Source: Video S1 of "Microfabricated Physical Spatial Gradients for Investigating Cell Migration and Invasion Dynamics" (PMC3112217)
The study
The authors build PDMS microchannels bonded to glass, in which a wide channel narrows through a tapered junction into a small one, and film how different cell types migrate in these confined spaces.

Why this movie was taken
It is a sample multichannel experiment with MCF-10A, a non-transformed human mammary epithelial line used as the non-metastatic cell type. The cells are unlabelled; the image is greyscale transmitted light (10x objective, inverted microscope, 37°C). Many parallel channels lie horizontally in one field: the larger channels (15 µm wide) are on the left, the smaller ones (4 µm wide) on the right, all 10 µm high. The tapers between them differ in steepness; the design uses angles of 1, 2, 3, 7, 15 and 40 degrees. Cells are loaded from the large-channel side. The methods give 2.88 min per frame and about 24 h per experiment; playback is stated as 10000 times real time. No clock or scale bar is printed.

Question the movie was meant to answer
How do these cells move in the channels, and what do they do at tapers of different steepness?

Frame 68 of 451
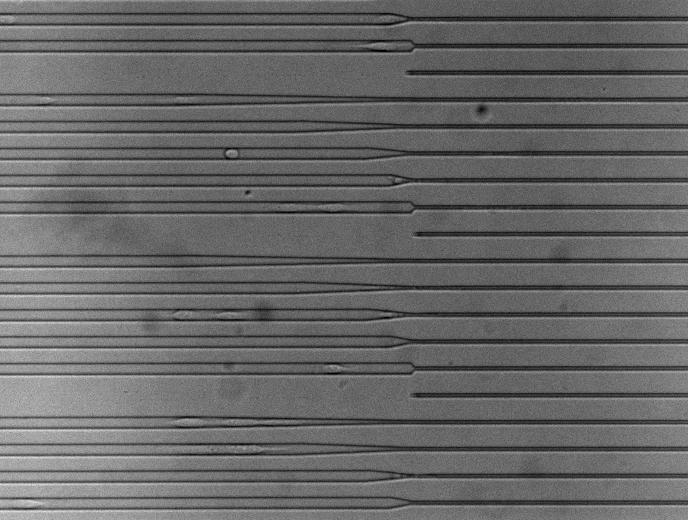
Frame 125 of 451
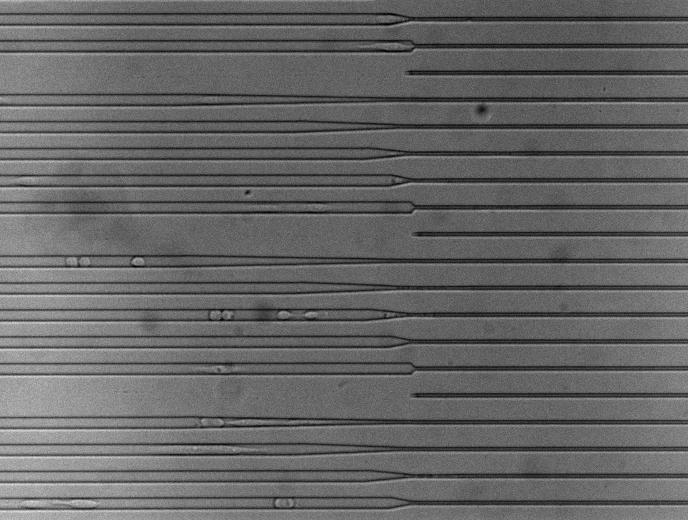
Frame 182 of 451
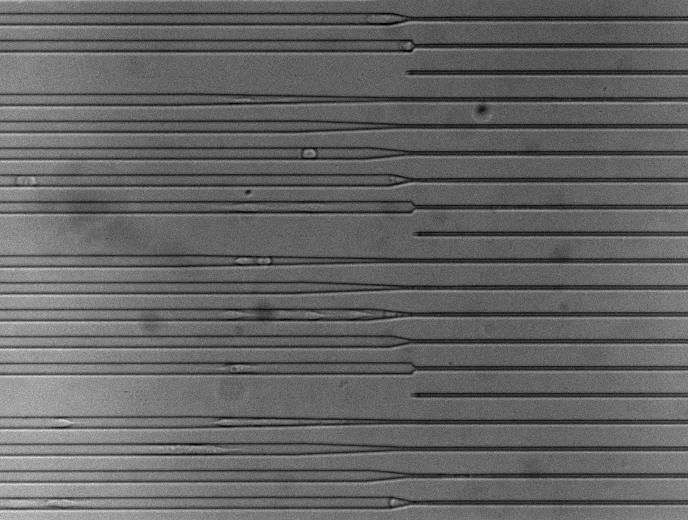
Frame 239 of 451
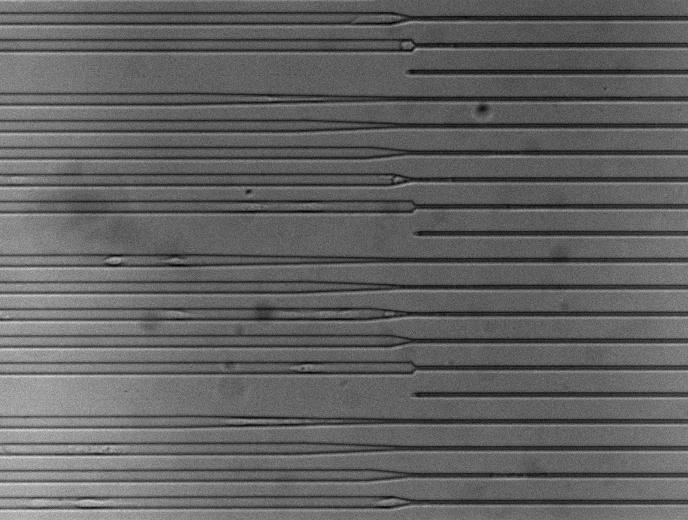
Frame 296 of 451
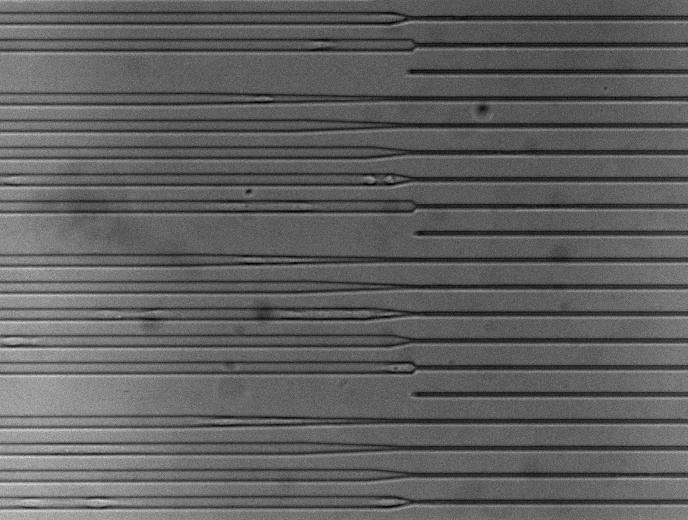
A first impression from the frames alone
A squeezed cell keeps speeding up inside a channel of constant width. After its rear clears the taper, the cell covers about 40 µm in frames 125-182, about 70 µm in 182-239 and about 170 µm in 239-296, roughly doubling per equal interval although the 4 µm geometry does not change. If the entrance were the only slow step, speed should jump once the nucleus is in and then stay flat. Slow motion instead persists for more than five hours after entry. This could be adaptation to confinement: nuclear softening or reshaping, loss of wall adhesions, or a switch from traction to friction- or water-flux-driven movement. The daughter that enters from an abrupt mouth moves at about 1.3 µm/min soon after entry, so a smaller or post-mitotic cell may need no adaptation. The displacements are seen; the mechanism is inference.

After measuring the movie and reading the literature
Squeezed cell restarts, then speeds up in channel
One breast epithelial cell in a 4 µm wide channel moved, stopped for about two hours, restarted and then sped up to roughly its original speed, but it was the only one of seven cells or cell bodies in such channels of this movie to do so.

What cannot be tested comes first. Nothing in this movie reports nucleus, adhesion, actin or flow, the channel exit lies outside the field, and only 1 of 7 bodies traced in the 4 µm channels stops and then makes a large ramp. Cause is therefore open.

The cell in the row-474 channel sits in its mouth for about three hours and then moves along a passage of constant width. The reader's three displacements hold: 47, 76 and 183 µm for frames 125-182, 182-239 and 239-296. Internal features move together in the kymograph and sideways image drift is about 0.1 pixel.

At full time resolution this is not a doubling. The cell runs at 0.5 µm/min as its rear clears the mouth, almost stops for two hours inside the narrow part, restarts near frame 200 at 0.75 µm/min, hesitates twice, and only from about frame 258 climbs to about 2 µm/min. Equal 57-frame windows averaged a pause, runs and a ramp into a smooth series. A single exponential and a single step both fit worse than a stop-go description. The final speed is close to the 2.3 µm/min approach speed in the wide channel, so 'recovers' is fairer than 'keeps speeding up'.

The other bodies speak against a rule. Row 151 runs and then stalls for about 18 hours; row 205 creeps and slows; left row 98 keeps a slow, level speed; row 44 moves at 1.0-1.4 µm/min from entry. In the MDA-MB-231 movie 2 of 5 forward runs speed up about twofold, 3 do not, and some cells reverse. Time in confinement does not by itself predict speed.

One check went partly against my reading. Of the five bodies that cross the right part of the field, three are faster there (rows 474, 44 and the middle of row 98) and two are not clearly so. Speeding toward the unseen exit therefore stays open at about 20%. A device-wide flow or timing change is unlikely, since neighbours do not ramp at those frames.

I favour intermittent migration with delayed recovery (about 58%), a description rather than a shown mechanism. The paper shows this cell in Video S5 and almost certainly in Fig 3B, whose outlines spread apart, and it models permeation as slowing followed by acceleration. It does not discuss this cell's pause or ramp; Figs 1 and 4 add nothing on speed. Acceleration after nuclear entry is known in hydrogel constrictions (PMC11338266). What is left is one cell's time course.

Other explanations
1. Time-dependent adaptation to confinement (nuclear softening, de-adhesion, change of drive). For: ramp at constant width hours after entry; 2 of 5 S2 runs speed up. Against: rows 151 and 205 stay confined for ~20 h without speeding; 3 of 5 S2 runs do not speed up and some cells reverse; a 2 h stop breaks the trend; no readout of any mechanism. About 13%.

2. Position-dependent speeding toward the unseen exit (less fluid ahead, or a source there). For: in S1, 3 of 5 bodies crossing x>600 are faster further right: row 474 (0.3 to about 2), row 44 (1.37 to 1.76), middle row-98 line (0.14 to 0.36 µm/min). Against: left row-98 body is 0.15-0.24 throughout, and the right row-98 line goes 0.36, 0.28, 0.14, 0.26 with, by eye, a fast exit at frames 200-208 that could be read either way; sizes of the rises differ greatly. About 20%; not excluded, and raised after a check.

3. Flow through that one channel. For: channels join open ports. Against: a whole-device change would act on rows 44 and 98 at frames 255-305 and they show no such ramp; flow in a single channel cannot be excluded. About 6%.

4. Tracking or timing artefact. Against: several internal lines move together, with almost no x drift. About 3%.

The daughter-cell idea (small or post-mitotic cells need no adaptation) rests on 1 cell and cannot be tested here.

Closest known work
Nearest: PMC3112217 (source, opened): same cell displayed (Fig 3B likely, S5) and a slow-then-accelerate model for permeating cells. Left as new: only the time course of this one cell, i.e. the second stop inside constant width and the late ramp.
PMC11338266 (opened, passages): nuclei in hydrogel constrictions slow on entry, then show an acceleration region once inside, read as elastic release and pushing; same entry-barrier logic, but short constrictions between chambers, and at 4 µm their acceleration toward the channel vanishes.
PMC8423822 (opened, passages): melanoma cells in microchannels are faster when adhesions are removed; population comparison, not a time course.
PMC12675006 (opened; abstract passage): narrow channels speed breast cancer cells through Piezo1/cPLA2/myosin II; compares widths.
PMC10427377 (opened, Methods passage): velocity is displacement over total time, so a ramp would be averaged out.
PMC12140319 (opened, abstract passage): stem cells faster in 3 than 10 µm channels; no time course seen in the passage.
PMC11495937, PMC9561764, PMC4262208, PMC7849737 (abstracts only, not opened): flow sensing and reversal, hydraulic resistance, constant-speed amoeboid cells in channels.

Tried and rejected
First kymographs without wobble removal were saturated by vertical jitter before frame 180 and replaced. The first automatic rear tracker jumped at frame 270; its later speeds were discarded for a guided tracker. The guided mid-body line hops between lines in 205-255, so only values after 260 are used. The row-44 value for x=640-684 in a check (-15 µm/min) is a tracking failure at the frame edge and is discarded; a check gives 1.72-1.77 there. Single exponential and one-step speed change fit worse. Body shrinkage as the cause: not seen. I first gave the exit-position rival 12% on by-eye reading; measuring the row-98 lines raised it. S2 speeds use hand-placed guides and about 2.2 µm/px, so are approximate; S3 kymograph unusable. No printed time course of speed since entry in long constant-width channels was found; the search covers titles and abstracts of the open subset only.

